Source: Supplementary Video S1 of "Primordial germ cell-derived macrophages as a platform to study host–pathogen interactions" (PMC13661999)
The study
The authors culture chicken primordial germ cells, differentiate them in vitro into macrophage-like cells (PGCdMs, labelled PGCdMac here), and test how these cells behave, including after gene editing.

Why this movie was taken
It is the live-imaging part of the phagocytosis assay. Unedited (WT) PGCdMs are incubated with pHrodo Red yeast (zymosan) particles, called beads in the label. The dye fluoresces at low pH, as inside phagosomes; it is shown red-orange over a transmitted-light (phase) image. An EGFP channel is also listed; some PGCdM lines carry a CSF1R-eGFP reporter, but whether this one does is not stated. The movie has at least two scenes, labelled Scene1 and Scene2, apparently shown one after the other. The printed numbers (Phase, EGFP, pHrSE: 0 to 150) have no unit; they may be frame indices. The first frame shown is dark, possibly a fade-in. Frame interval, duration and scale are not given.

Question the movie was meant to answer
How do the cells and the particles interact over time, and does the red signal change, where and in which cells?

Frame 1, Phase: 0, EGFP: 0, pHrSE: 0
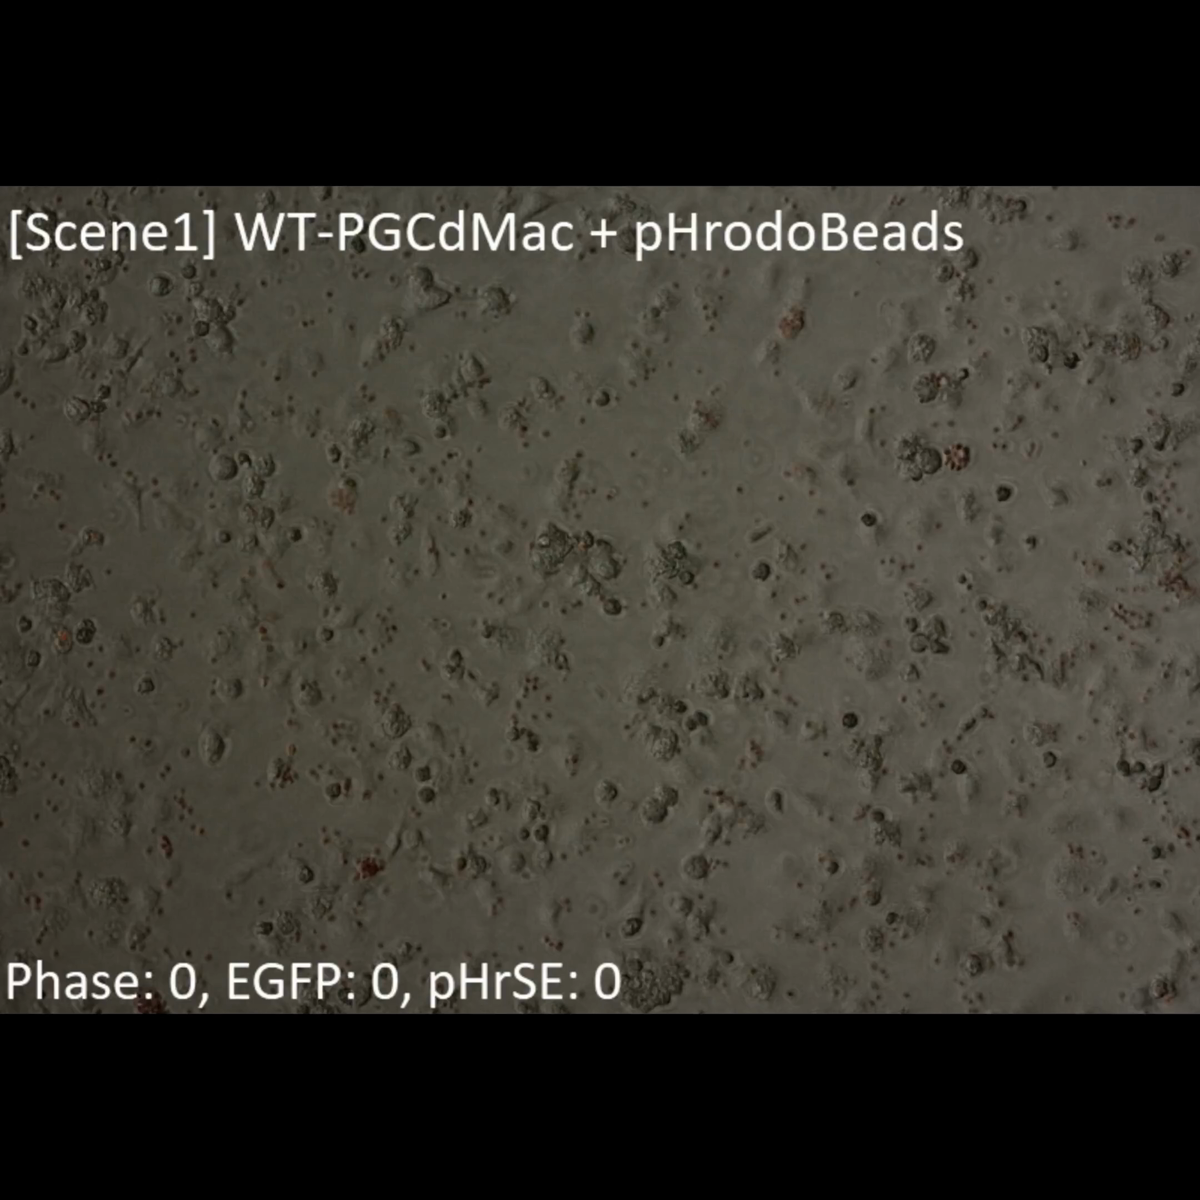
These are macrophage-like cells derived from chicken primordial germ cells, here meeting yeast-wall zymosan. In mammalian macrophages, Dectin-1, TLR2 and, if serum is present, complement receptors bind such particles; clear Dectin-1 relatives are known only in mammals (PMC3322459), so chicken cells probably rely on other receptors. Actin then drives the membrane around the particles, and the sealed phagosome acidifies through the V-ATPase and fusion with endosomes and lysosomes. pHrodo brightens as pH falls, so the experiment asks whether germline-derived cells can complete this whole sequence, since binding alone should leave the dye dim.

The culture is mixed: rounded and granular cells, some in clumps, sit among a few flattened or elongated ones with processes, which suggests varied adhesion or maturity. Small, dark, compact bodies may be dying or poorly attached cells. Most zymosan particles still lie singly or in small groups between cells, with weak signal, so plenty of prey remains. A few cells or cell-sized clusters already carry concentrated pHrodo signal, including grape-like groups of particles; probably some of these cells began engulfing before recording started, though particles clumped on a cell surface could look similar. No EGFP is evident. The image is dark and focused near the free particles, so its brightness is a poor baseline for acidification.

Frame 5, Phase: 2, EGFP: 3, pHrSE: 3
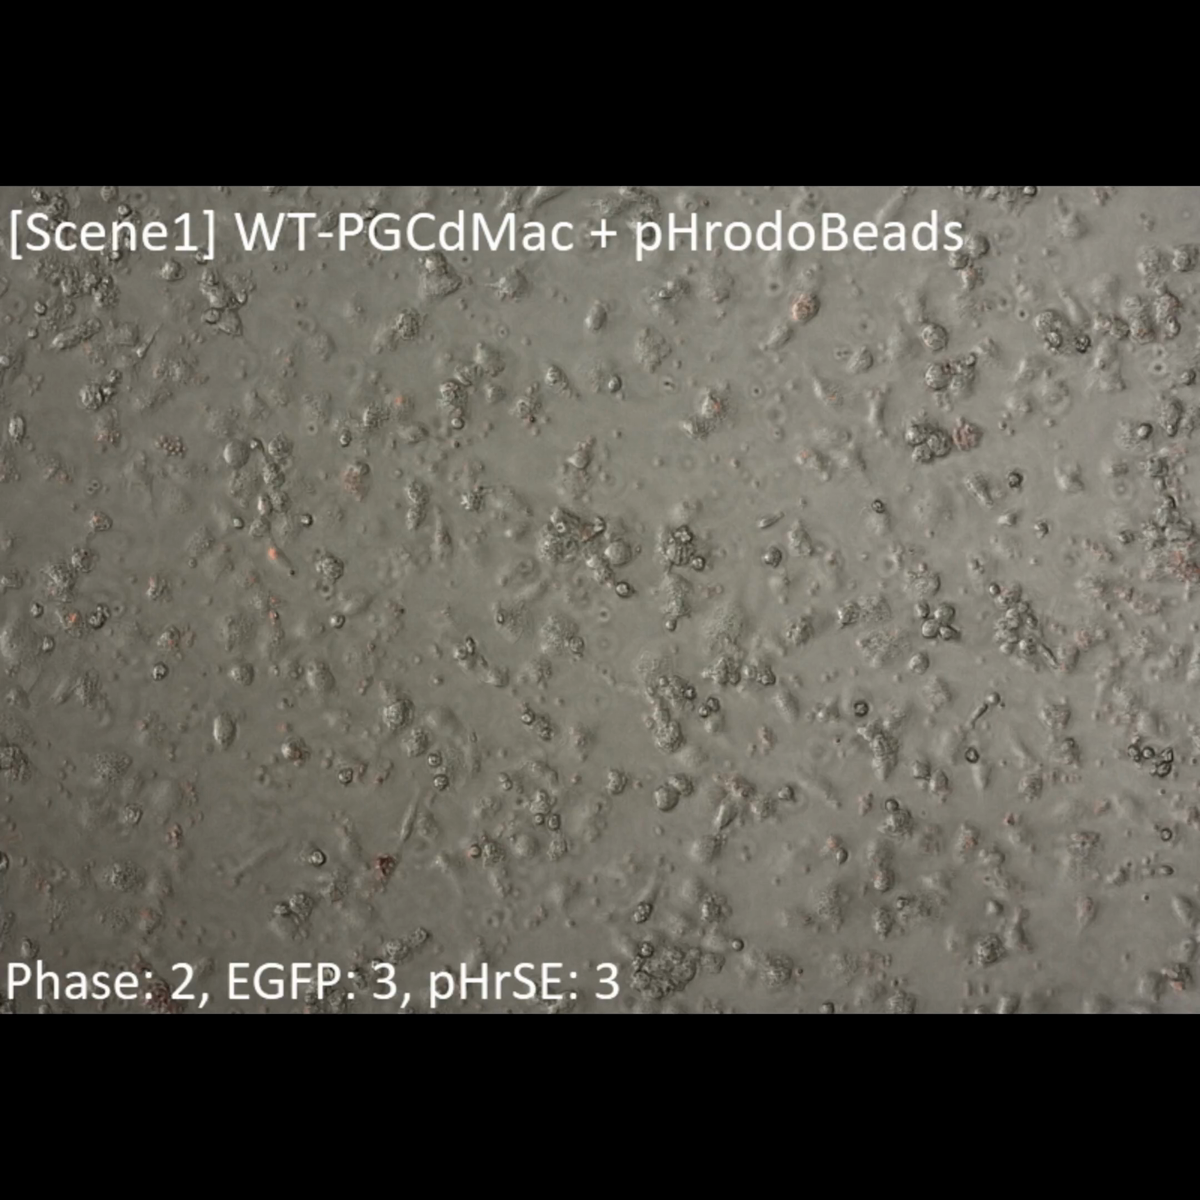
A few cells probably already hold zymosan in acidic compartments, but most of the population shows no clear new uptake yet. The clearest gain is at one end of a slender, elongated cell left of centre, where a compact pHrodo spot now stands out, with smaller points close by. A fall in pH inside a newly sealed phagosome, through V-ATPase pumping, would produce such a local gain, though a particle coming into focus could contribute.

The rounded cell near the top that carried signal earlier still does, now within a granular cell body, which favours internalised particles without proving it. The grape-like group keeps only a faint signal and still looks like a tight clump of particles lying against smooth cells, so it may be bound or self-adhering zymosan.

Free zymosan looks scarcer, but the focal plane has shifted, so this cannot be counted as uptake. Brightness jumped in one step together with focus, so part of any apparent change is optical. EGFP remains undetectable.

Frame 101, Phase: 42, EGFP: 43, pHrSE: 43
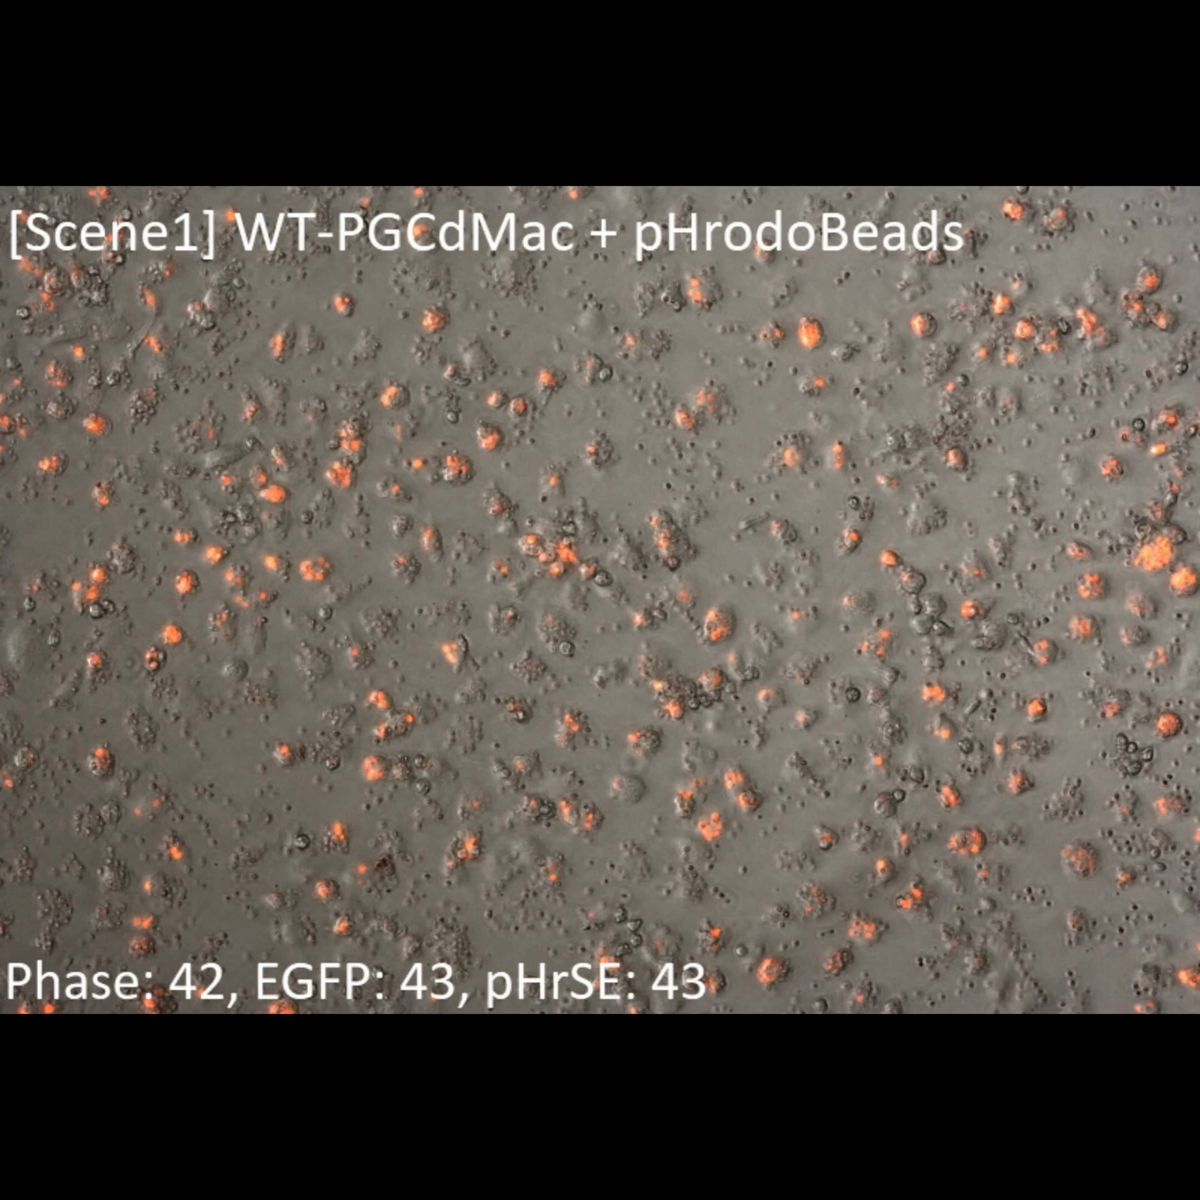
The PGCdMs have moved from scattered early uptake to widespread phagosome acidification. About 14 pHrodo patches stand out by count 10, 38 by 15 and roughly 170 by 43, still rising. The rounded cell near the top brightens steadily in place, and a cluster at the right edge becomes intense early, as expected if V-ATPase acidifies accumulating zymosan cargo.

Free particles in view multiply about threefold between counts 3 and 35, gradually enough to suggest settling, so the staggered onset may reflect when prey reaches each cell as well as how fast each cell engulfs it. These particles stay dim while cells brighten, an internal control against general dye brightening or acid medium.

Response is uneven: smooth rounded cells in a right-hand clump and many compact bodies remain unlit, perhaps immature or dying. Many granular aggregates are also dim, possibly bound but unacidified zymosan; the early grape-like group is one of them, gathering more particles while barely brightening. EGFP remains undetectable.

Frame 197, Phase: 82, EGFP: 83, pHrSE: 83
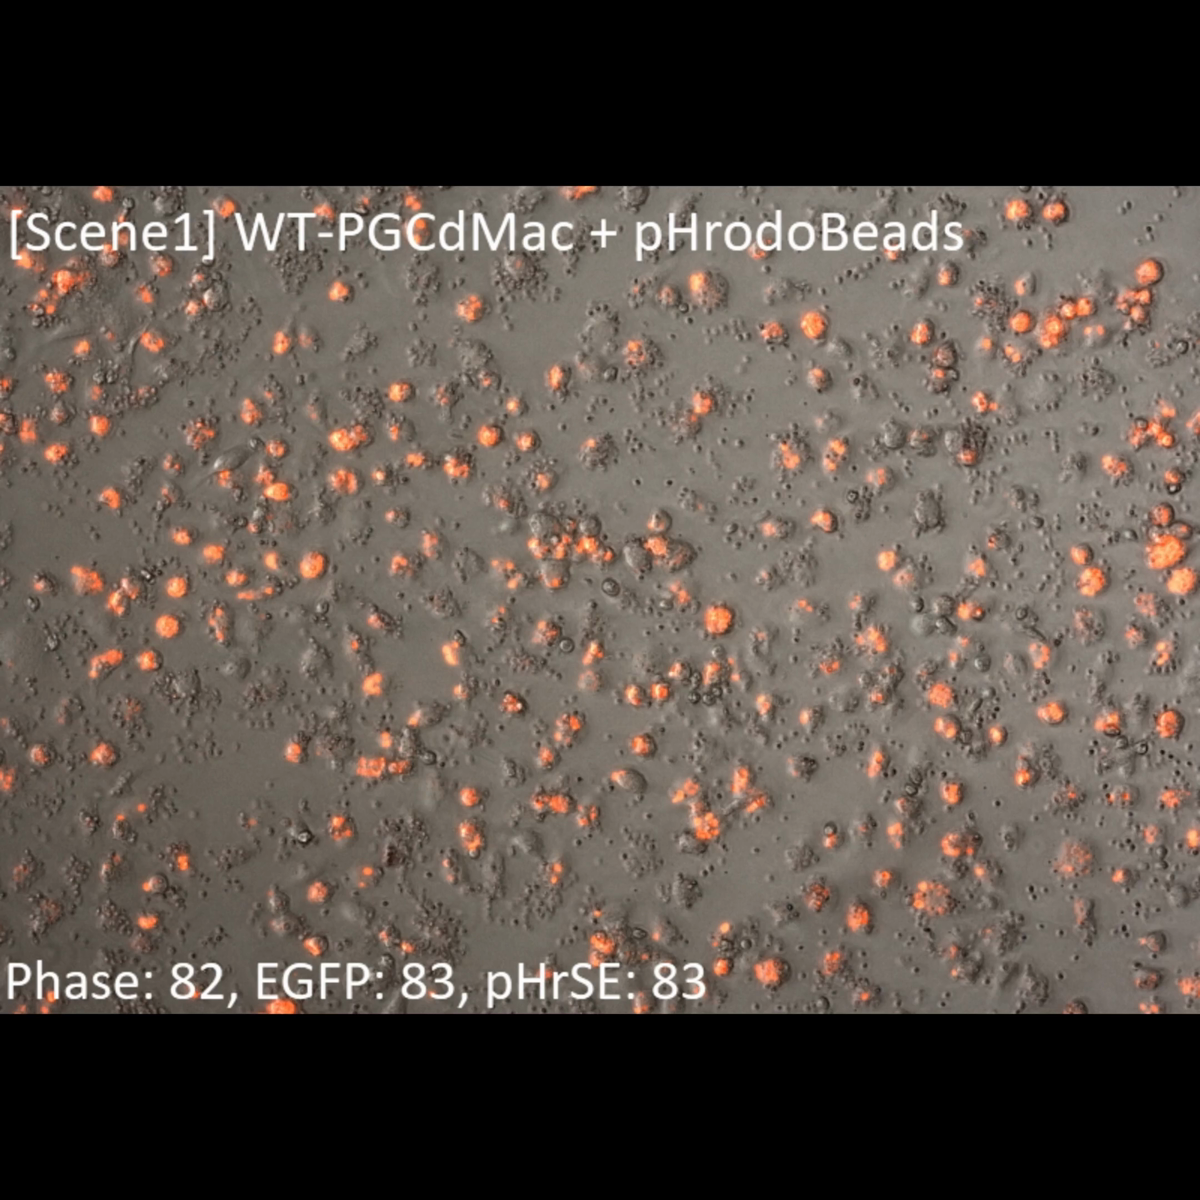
The PGCdMs are now consolidating more than starting: total pHrodo signal about doubles between 43 and 83, while the number of lit patches grows by only about a quarter. Many cells that showed only a few spots at 43 are now filled, as in several rounded cells left of centre and one beside the bright right-edge cluster. This fits repeated uptake, with each new phagosome acidifying and perhaps fusing with lysosomes; further acidification of cargo already inside could add to it. The early rounded cell near the top has nearly levelled off from about count 55, suggesting full cargo or a pH near its lower limit, although its display is partly saturated.

Acidity can also be lost. In the upper middle, one of two touching loaded cells dims from 77 and goes almost dark between 80 and 83, leaving a body packed with dim particles while its partner stays bright; a cell near the right edge does the same. Phagosome leakage or cell death would explain so fast a loss.

In the upper-right group, cells draw closer as their signal strengthens, so crowding may explain part of the local gain. Free particles remain plentiful and dim. The smooth right-hand clump stays mostly unlit, which suggests lower competence. EGFP remains undetectable.

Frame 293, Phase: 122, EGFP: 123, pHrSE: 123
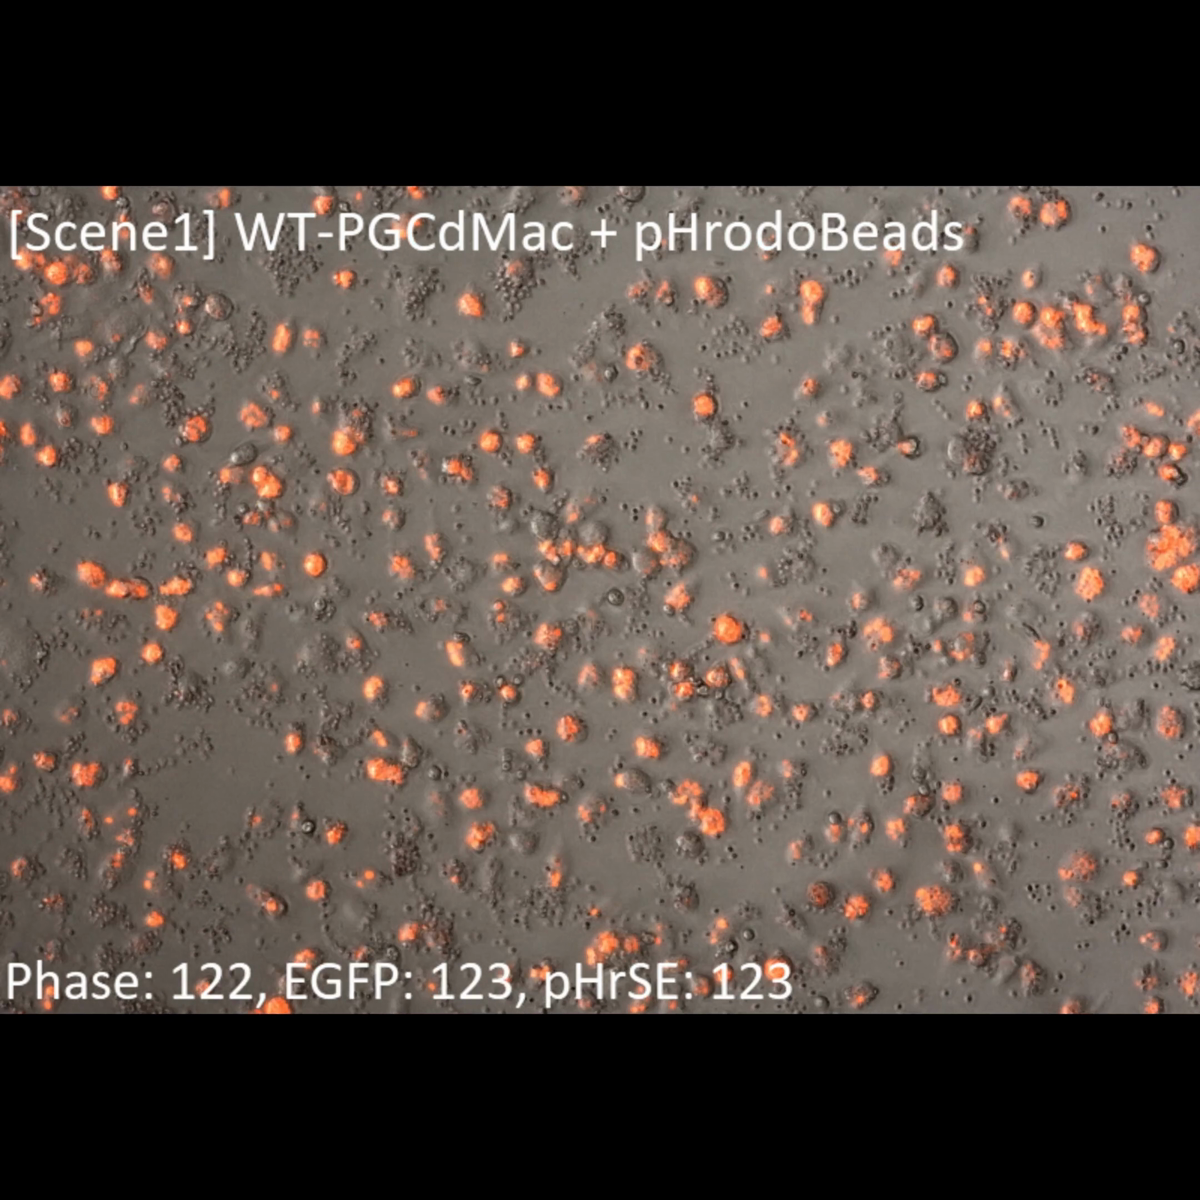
The PGCdM population is still gaining acidic cargo but about half as fast as before: total pHrodo signal rises by roughly a quarter between 83 and 123. Filling cells, lack of competence and a pH near its lower limit could all slow it, and display saturation may hide further gain. The right-edge cluster gains about a fifth by 105, as it spreads over neighbours that were mostly unlit, forming a broad patch; adhesion, overlap and fusion cannot be told apart.

At the same time a few loaded cells fail. Two on the right and one right of centre lose most of their signal within one to three pictures (about 92–95, 98–100 and 110–113), with no matching gain beside them. Leaky phagosomes in dying cells would do this, and it means some dim, particle-filled bodies were acidic earlier. The partner cell in the upper middle stays bright beside its darkened neighbour.

The cells remain mobile. Loaded cells left of centre come to lie in a short row, and the upper-right group keeps rearranging. The smooth, unlit right-hand clump loosens, so its cells are not simply inert. Free zymosan stays plentiful and dim, so depletion is an unlikely cause of the slowing. EGFP remains undetectable.

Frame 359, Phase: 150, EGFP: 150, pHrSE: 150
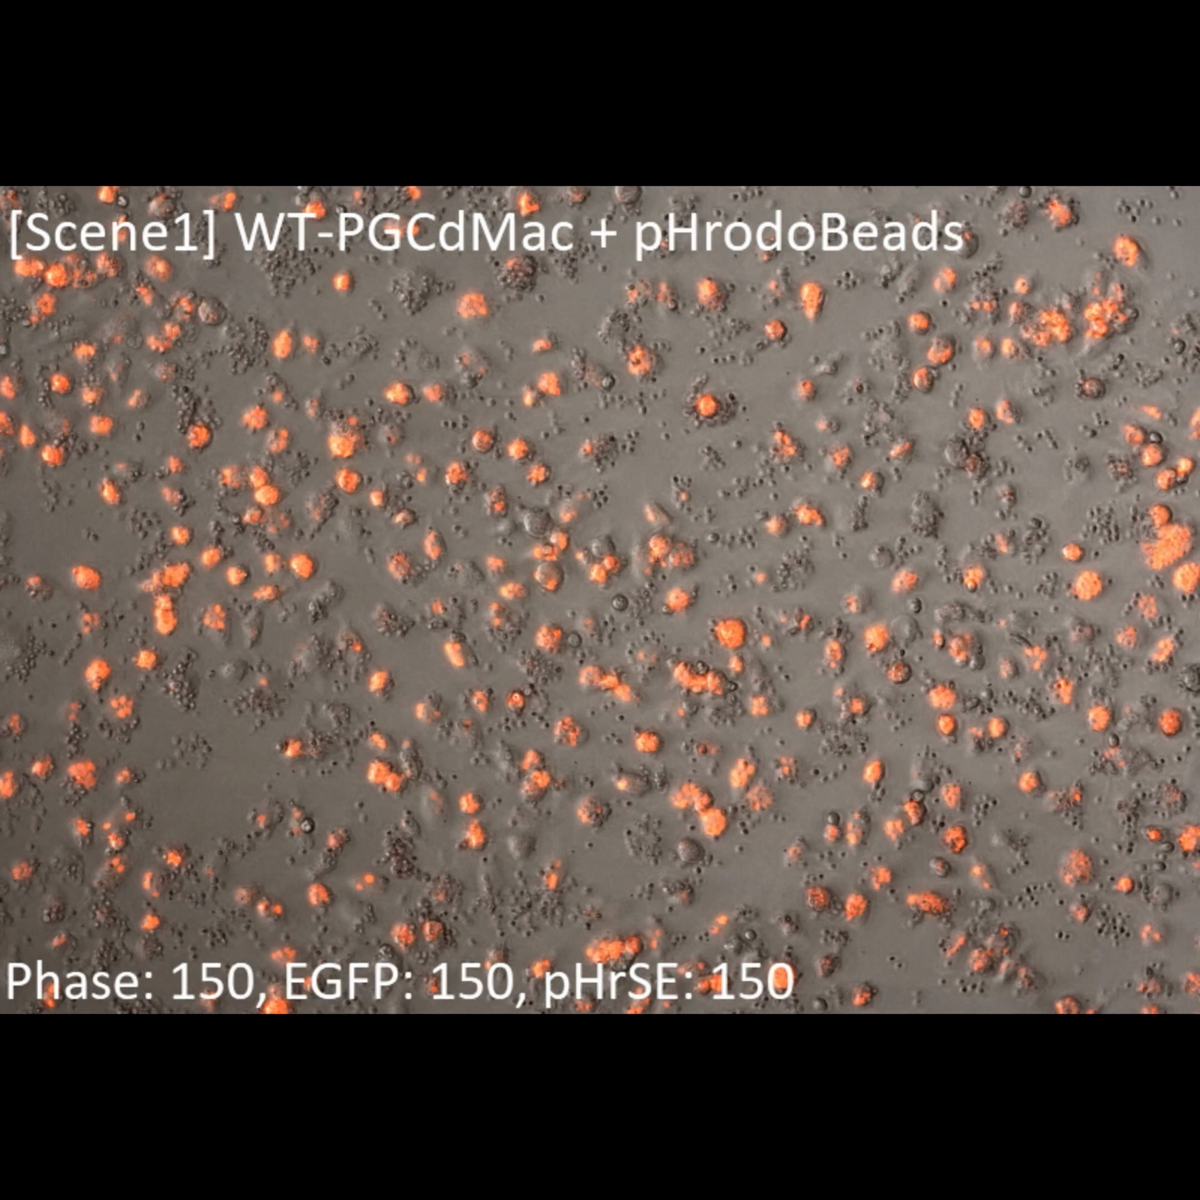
The PGCdMs now mainly move and regroup, with total pHrodo signal rising only about a tenth more, so the response is slowing toward a plateau. Left of centre, most of the short row folds into a compact cluster with little change in signal, so these cells carry their phagosomes without visible loss of acidity. The broad right-edge patch becomes more continuous; cell borders are not resolved, so adhesion and fusion remain open.

Retention is not universal. A loaded cell low on the left darkens between 130 and 135, and one at the lower right edge between 140 and 143. A smooth, unlit oval cell above the folding cluster turns within one picture, 135 to 138, into a swollen pale ghost that fades, which looks like lysis. Cell death therefore probably adds to the unlit population.

The loaded cell in the upper middle becomes ringed by dim particles from about 128. Most come from the darkened body of its former neighbour, which spreads around it, so it may be binding a dead cell's remains rather than fresh prey. The ring does not light up by the end, which suggests slow engulfment. Many other aggregates stay dim and free prey is plentiful. EGFP remains undetectable.

